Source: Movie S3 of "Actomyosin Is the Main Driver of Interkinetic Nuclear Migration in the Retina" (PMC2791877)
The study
The authors film the retinal neuroepithelium of living zebrafish embryos, whose elongated progenitor cells span from an apical surface to a basal lamina. The nuclei of these cells change position along that axis between divisions, and the authors ask how they move and which parts of the cytoskeleton are involved.

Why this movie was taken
It is part of the basic description of microtubules in untreated control cells. The embryo is 28 hours postfertilization and expresses EB3-GFP, which marks the plus ends of growing microtubules. It is a single greyscale panel of confocal time-lapse, one frame every 20 s for 33 min, with a clock in seconds printed at the top left (0 to 1980 sec). The caption says that bright dots at the apical side label the centrosome. Nuclei are not said to be labelled. The frames do not mark which end is apical, and no scale bar is given.

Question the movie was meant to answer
Where are growing microtubule ends seen in these cells, and how, if at all, do they move relative to the long axis of the cell?

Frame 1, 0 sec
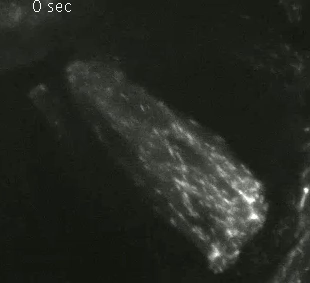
Neuroepithelial progenitors of the retina are stretched between the apical surface and the basal lamina, and their nuclei travel along that axis between divisions. In such epithelia, interphase centrosomes usually sit near the apical surface and organise microtubules that run lengthwise, with plus ends thought to point mostly basally. Dynein and kinesins could carry a nucleus along these tracks, though actomyosin could move it instead, so the layout and polarity of the microtubules matter. EB3-GFP binds the growing plus end and falls off as the lattice ages, so each comet reports a polymerising tip rather than the whole microtubule.

Here a clump of neighbouring cells expresses EB3-GFP while the tissue around it is mostly dark, probably because expression is mosaic. The cells already hold many growing ends, seen as short streaks lying mostly parallel to the long axis. The brightest spots cluster at the lower-right end of the clump, and given the caption these are probably centrosomes, making that end apical and the dimmer, opposite end basal. Elongated darker zones flanked by streaks may be nuclei that exclude EB3, but nothing labels them. One frame gives the alignment of growth, not its direction; following comets from the centrosomes will test that.

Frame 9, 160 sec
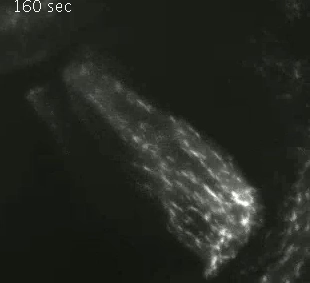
The progenitors keep renewing their lengthwise microtubules: almost every EB3 streak in the cell bodies is displaced or replaced from one 20 s frame to the next, while the overall alignment along the apicobasal axis holds. This is expected if each tip polymerises briefly before pausing or shrinking, or grows out of the focal plane, so a stable track layout is built from short-lived ends. The bright foci at the presumed apical end behave differently. Several, including the one at the clump's lower tip, stay near the same place throughout, though their shape and brightness fluctuate. That persistence strengthens their reading as centrosomes, where new ends probably nucleate continually.

Growth already has a direction. Once drift is allowed for, the streaks of one frame fit those of the next best when shifted toward the dim, presumed basal end by about 6% of the clump's length, with much less match apically; seven of eight frame pairs agree. Plus ends therefore mostly grow away from the foci. Most single comets are too crowded to follow, so a minority growing apically cannot be excluded. Streaks also reach the dimmer half, so growth is not confined to the centrosome region. The streak-poor zones remain elongated and bordered by comets, compatible with microtubules running around nuclei.

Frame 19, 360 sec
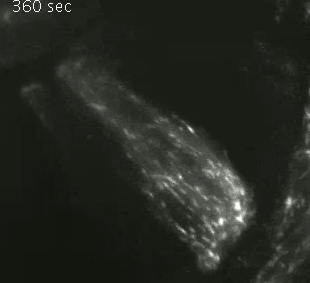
The progenitors keep most of their EB3 signal concentrated at the presumed apical end, where it now resolves into compact, rounded foci along the border. An irregular bright patch at 160 sec gives way to a row of distinct dots, clearest from 260 sec on. Round, recurring dots fit one centrosome per neighbouring cell better than passing tips do, since comets appear as streaks. Their brightness still varies, perhaps with the number of ends nucleating or with focus, so I would not claim that each dot is the same centrosome throughout.

Away from the foci, streaks run along the same axis and thin out basally, and growth there is basally directed. One bright comet, isolated on the clump's upper flank, moves basally between 340 and 360 sec. The population agrees, with the streak pattern shifting basally by about 6% of the clump's length per 20 s, as in the first minutes. This is the polarity expected if minus ends are held at apical centrosomes. Comets still skirt an elongated dark zone on the lower flank, consistent with microtubules growing around a nucleus. The lattice therefore renews itself without reorienting.

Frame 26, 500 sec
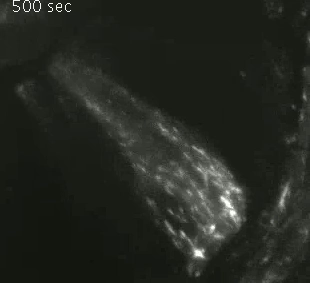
The progenitor at the clump's lower edge now shows the expected layout most clearly: growing microtubule ends line up along its flank and converge on one bright focus near the presumed apical end. That focus brightens from 380 sec and persists through changes of shape, as a centrosome nucleating many ends would. By 460 to 500 sec, streaks run from it basally along the border of an elongated dark zone, probably a nucleus enclosed by microtubules. Fainter signal also fans out on the focus's far side, strongest at 480 sec, so the centrosome probably sits just short of the apical tip and some short microtubules may grow toward it.

In the neighbouring cells, the apical dots join into an irregular band by 460 to 480 sec, then separate into elongated patches. This weakens my earlier one-dot-per-centrosome reading: clustered growing ends or motion during scanning could contribute. Growth away from the foci continues: the isolated comet on the upper flank takes another basal step by 380 sec, and the streak pattern shifts basally in every frame pair of this interval. Convergence on a focus therefore reflects ends leaving it rather than arriving. The clump's slight shift is shared with its dim neighbour, so it is tissue drift.

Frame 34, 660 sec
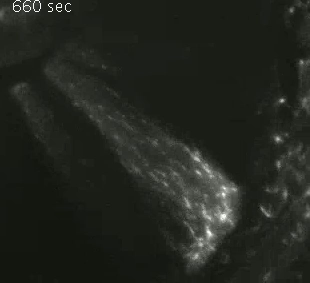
The progenitors keep growing microtubules lengthwise and mostly basally, but near the presumed apical end some growth now also runs across the axis. At 580 to 600 sec, short bright lines cross the apical ends between foci, one reaching the lower focus, and by 640 sec angled lines meet the border. They are probably ends growing obliquely from centrosomes into the apical endfeet. In chick and mouse neuroepithelium, EB3 comets leave the centrosome radially, then turn along the apical junctional belt (PMC5653239), so such growth is plausible here. Chance alignment of comets from overlapping cells could look similar.

The lower focus persists to 600 sec, then becomes diffuse as the streaks beside its dark zone fade. EB3 signal falls by about 30% in the cell bodies between 580 and 620 sec and stays low, dropping at both ends of the cells at once. More of the dim neighbouring cell comes into view at the same time and the tissue beyond the apical border changes texture, so a focal shift explains this better than lost nucleation or a moving nucleus. The two basal tips end side by side near a rounded structure, probably the lens, which supports the assigned polarity.

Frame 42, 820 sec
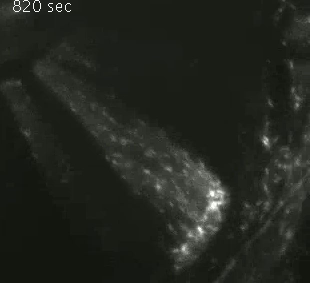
The progenitors keep their centrosome-like foci at the apical end while renewing the growing ends around them. At 680 sec EB3 signal forms an arc along the inside of the apical border. By 740 sec compact foci stand out, including two at the lower edge, one with streaks meeting at it from the basal side. By 800 sec a row of dots lines the border, and by 820 sec several merge into a bright cluster. Return of compact foci at the lower edge fits the earlier fading being a focal shift, not lost nucleation. At 740 to 760 sec faint signal lies beyond some foci, as expected if centrosomes sit just beneath the apical membrane.

In the cell bodies, comets at 820 sec look shorter and rounder than the long streaks at 680 sec. Comets shorten when growth slows, but the usual basal step per 20 s is about as large as before, so microtubules crossing this new focal plane obliquely explain the change better. The basal bias itself is weaker here, seen in only five of eight frame pairs, perhaps because tilted comets leave the plane sooner. Short-lived comets also appear along the dim neighbour's flank, so its lattice is dynamic too. The clump and this neighbour drift together, so this is not cell migration.

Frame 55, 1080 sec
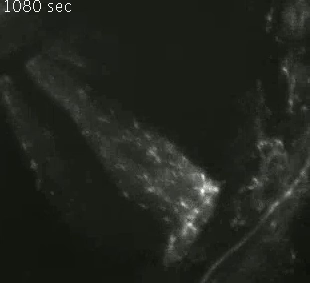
The progenitors keep a stable apical nucleation zone, and at 1080 sec some foci there look like small asters. A pair of bright foci at the upper apical corner recurs from 820 to 1040 sec, then becomes star-shaped with short rays. A lower focus also becomes cross-shaped. Rays meeting at a focus are what a centrosome nucleating in several directions would give, though overlapping comets could mimic this. The pair could be the centrosomes of two neighbouring cells or a duplicated pair in one; neither a spindle nor a rounded mitotic cell is evident.

Some long streaks return at 900 sec and line the upper flank up to this corner at 1000 to 1040 sec, but comets in the cell bodies as a whole stay shorter and rounder than before the focal shift. They still step basally by the usual distance, in ten of thirteen frame pairs, so growth has not slowed; tilt or focus remains the likelier cause. Comets also border a dark, probably nuclear zone in mid-body. The apical edge becomes more angular and the lower end narrower as everything drifts, so changing focus may explain the shape.

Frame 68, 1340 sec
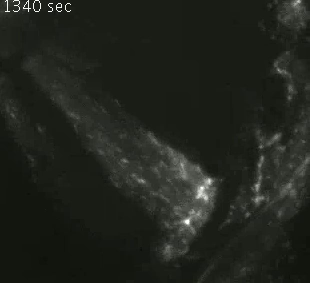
The progenitors keep their nucleation sites anchored apically while the microtubules around them keep growing basally and turning over. After a curved band at 1120 sec, compact foci stand out at the upper apical corner and lower down the border at 1160 sec, and both sites recur through 1340 sec despite changes in shape. Such anchoring fits centrosomes held near the apical surface. The star shapes at 1080 sec led to no visible spindle or cell rounding, so they were more likely interphase asters than a start of division.

A few long, gently curved streaks run from the apical region into the cell bodies at 1200 sec, and at 1300 sec oblique lines meet at the lower focus. Most comets stay short, and are no shorter at 1340 sec than at 1200 sec, so the array is not switching between states. The streak pattern still shifts basally in eleven of thirteen frame pairs, by about 5 to 6% of the clump's length. At 1260 to 1300 sec a dark area lies just basal to the foci, possibly an apically placed nucleus. Beyond the apical border, branched outlines rearrange. They could belong to the flat pigment epithelium, which wraps the neural retina by 24 hpf (PMC8530511), to motile periocular mesenchyme, or to changing focus.

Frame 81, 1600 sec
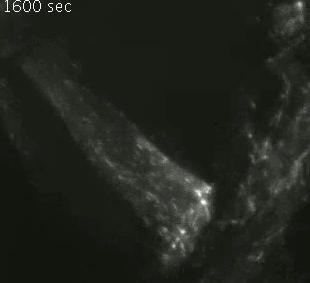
The progenitors keep their growing ends concentrated in the apical endfeet, while the layout there suggests microtubules bracketing a nucleus. At 1380 to 1420 sec an elongated dark zone lies just basal to the upper foci, with comets along both sides and a long streak on its lower flank. A dark area was already there at 1260 to 1300 sec, so an apically placed nucleus is more plausible. The zone is less distinct by 1520 sec, but focus or overlapping cells could explain that, and I would not call it nuclear movement.

The upper foci persist, merging and separating into a row of dots by 1600 sec. The lower end goes from one or two foci to a cluster of small dots, more than its few cells' centrosomes would readily explain; some are probably comets seen end-on. In the cell bodies growth stays lengthwise and mainly basal, in ten of thirteen frame pairs, and its 20 s step is unchanged. Comets begin to lengthen again toward the end, so their earlier roundness did not reflect a lasting change in growth. Beyond the apical border, processes keep rearranging while the clump barely shifts, which favours motile cells over drift alone.

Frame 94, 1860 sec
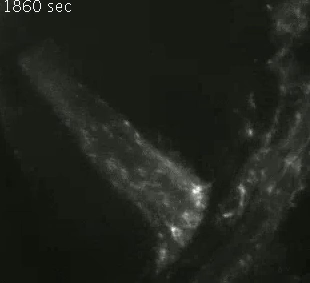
The progenitors keep nucleating microtubules from recurring apical sites. At the lower site, the scatter of dots at 1600 sec gives way to one dominant focus at 1640 sec, supporting the idea that many of those dots were passing comets. A long streak from the cell body meets this focus at 1680 sec; signal there looks star-shaped at 1780 sec and more triangular at 1860 sec. A second focus nearer the clump's lower tip appears at 1680 to 1700 sec, so more than one cell's centrosome probably lies here. The upper foci pack together at 1680 sec, spread along the border at 1720 to 1780 sec, then regroup by 1820 sec, without a visible spindle or rounding.

In the cell bodies comets are as long as at the start, longest around 1680 sec, and they still move basally in eleven of thirteen frame pairs. Long streaks meeting a focus are therefore best read as microtubules growing out from it. At 1820 sec a line of signal crosses between the two sites, again showing probable growth across the endfeet. Outside the apical border, a thin bent process persists and reshapes its tip, with EB3 streaks inside; it may belong to mesenchyme or to the forming pigment epithelium.

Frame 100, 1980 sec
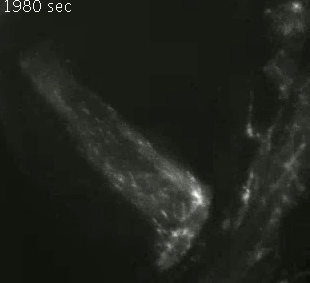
The progenitors finish the movie as they began, with growing microtubule ends renewed lengthwise in the cell bodies and concentrated at the presumed apical end. The upper site splits into several dots at 1900 sec, then condenses by 1920 sec into one focus that persists to the end. From 1940 sec a streak runs from it along the upper flank, as expected if a centrosome feeds microtubules basally. The lower site is less steady: separate foci at 1920 sec become a row of dots across the endfeet by 1980 sec, so several cells' centrosomes and passing comets probably overlap there.

At 1960 sec an oblique line runs from the upper focus toward the lower site, again showing probable growth across the endfeet. Five of these last six frame pairs favour basal displacement, too few to be conclusive alone, but they agree with the rest of the movie. Over 33 min the cells thus show apical foci that stay in place and growing ends that mostly leave them basally. A minority growing apically is not excluded, and no labelled nucleus links these tracks to nuclear movement.

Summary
Retinal progenitors maintain a lasting lengthwise microtubule array from short-lived ends that grow mainly from apical to basal. EB3-GFP marks only polymerising tips. Streaks in the cell bodies moved or were replaced between most 20 s frames, yet stayed mostly parallel to the long axis from 0 to 1980 sec. Signal was densest at one end, read as apical from the caption, and thinner toward the presumed basal tips.

Bright foci recurred near the apical border and stayed in place while streaks moved, as expected of centrosomes nucleating microtubules. Streaks converged on a lower focus at 460–500 sec, some foci looked like small asters at 1080 sec, and a streak joined the upper focus at 1940–1980 sec. Foci also merged, split and faded, so not every dot is one centrosome. At 1980 sec the lower site was a row of dots.

No spindle or mitotic rounding was evident, so the asters are probably interphase. Signal fell in a step at 580–620 sec throughout the cells as other tissue came into view, so a focal shift explains this, and drift with changing focus could explain the clump's changing outline.

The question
The movie largely answers it. Growing ends occur along the cell bodies and are concentrated at the presumed apical end, around centrosome-like foci (0, 500, 820 and 1980 sec). Their alignment with the long axis is clear at 0 and 500 sec, although some growth probably crosses the apical endfeet.

Growth is mainly basal. With drift allowed for, the streak pattern shifts basally by about 6% of the clump's length per 20 s, in 74 of 91 frame pairs; the bias reverses when time order is reversed and is lost when frames are shuffled. One isolated comet on the upper flank can be followed basally from 340 to 380 sec. The bias is inconclusive by itself at 660–820 and 1860–1980 sec. Because most comets are too crowded to follow singly, the basal fraction is not known and some apical growth is not excluded. Polarity rests on the caption, the foci and the lens-like structure beside the basal tips. Without labelled nuclei, the movie cannot show whether these microtubules move them.

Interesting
1. Some growing ends seem to cross the apical endfeet (580–600, 1820 and 1960 sec). In chick and mouse neuroepithelium, centrosomes nucleate a subapical wheel of microtubules that is continuous with the lengthwise ones (PMC5653239); the same may exist here. Confidence is moderate to low, because comets in overlapping cells could align. Fast volumetric EB3 imaging with a membrane marker in single cells would test this.

2. Comets border elongated dark zones (500, 1380–1420 sec), suggesting that microtubules surround nuclei. Since most ends grow basally, a minus-end motor such as dynein could pull a nucleus apically and a kinesin push it basally, or the tracks may merely skirt it. Confidence is moderate for exclusion, low for any force. Co-imaging a nuclear marker, a centrosome marker and EB3, then locally disrupting microtubules, would separate these.

3. Comets become shorter and rounder after about 700 sec, are roundest around 960–1300 sec, and are long again from about 1540 sec, yet their usual basal step per 20 s does not shrink with them. Slower growth is therefore unlikely, and microtubule tilt or the focal shift likelier. Confidence is moderate. Tracking comets in 3D at 1–2 s intervals would decide.

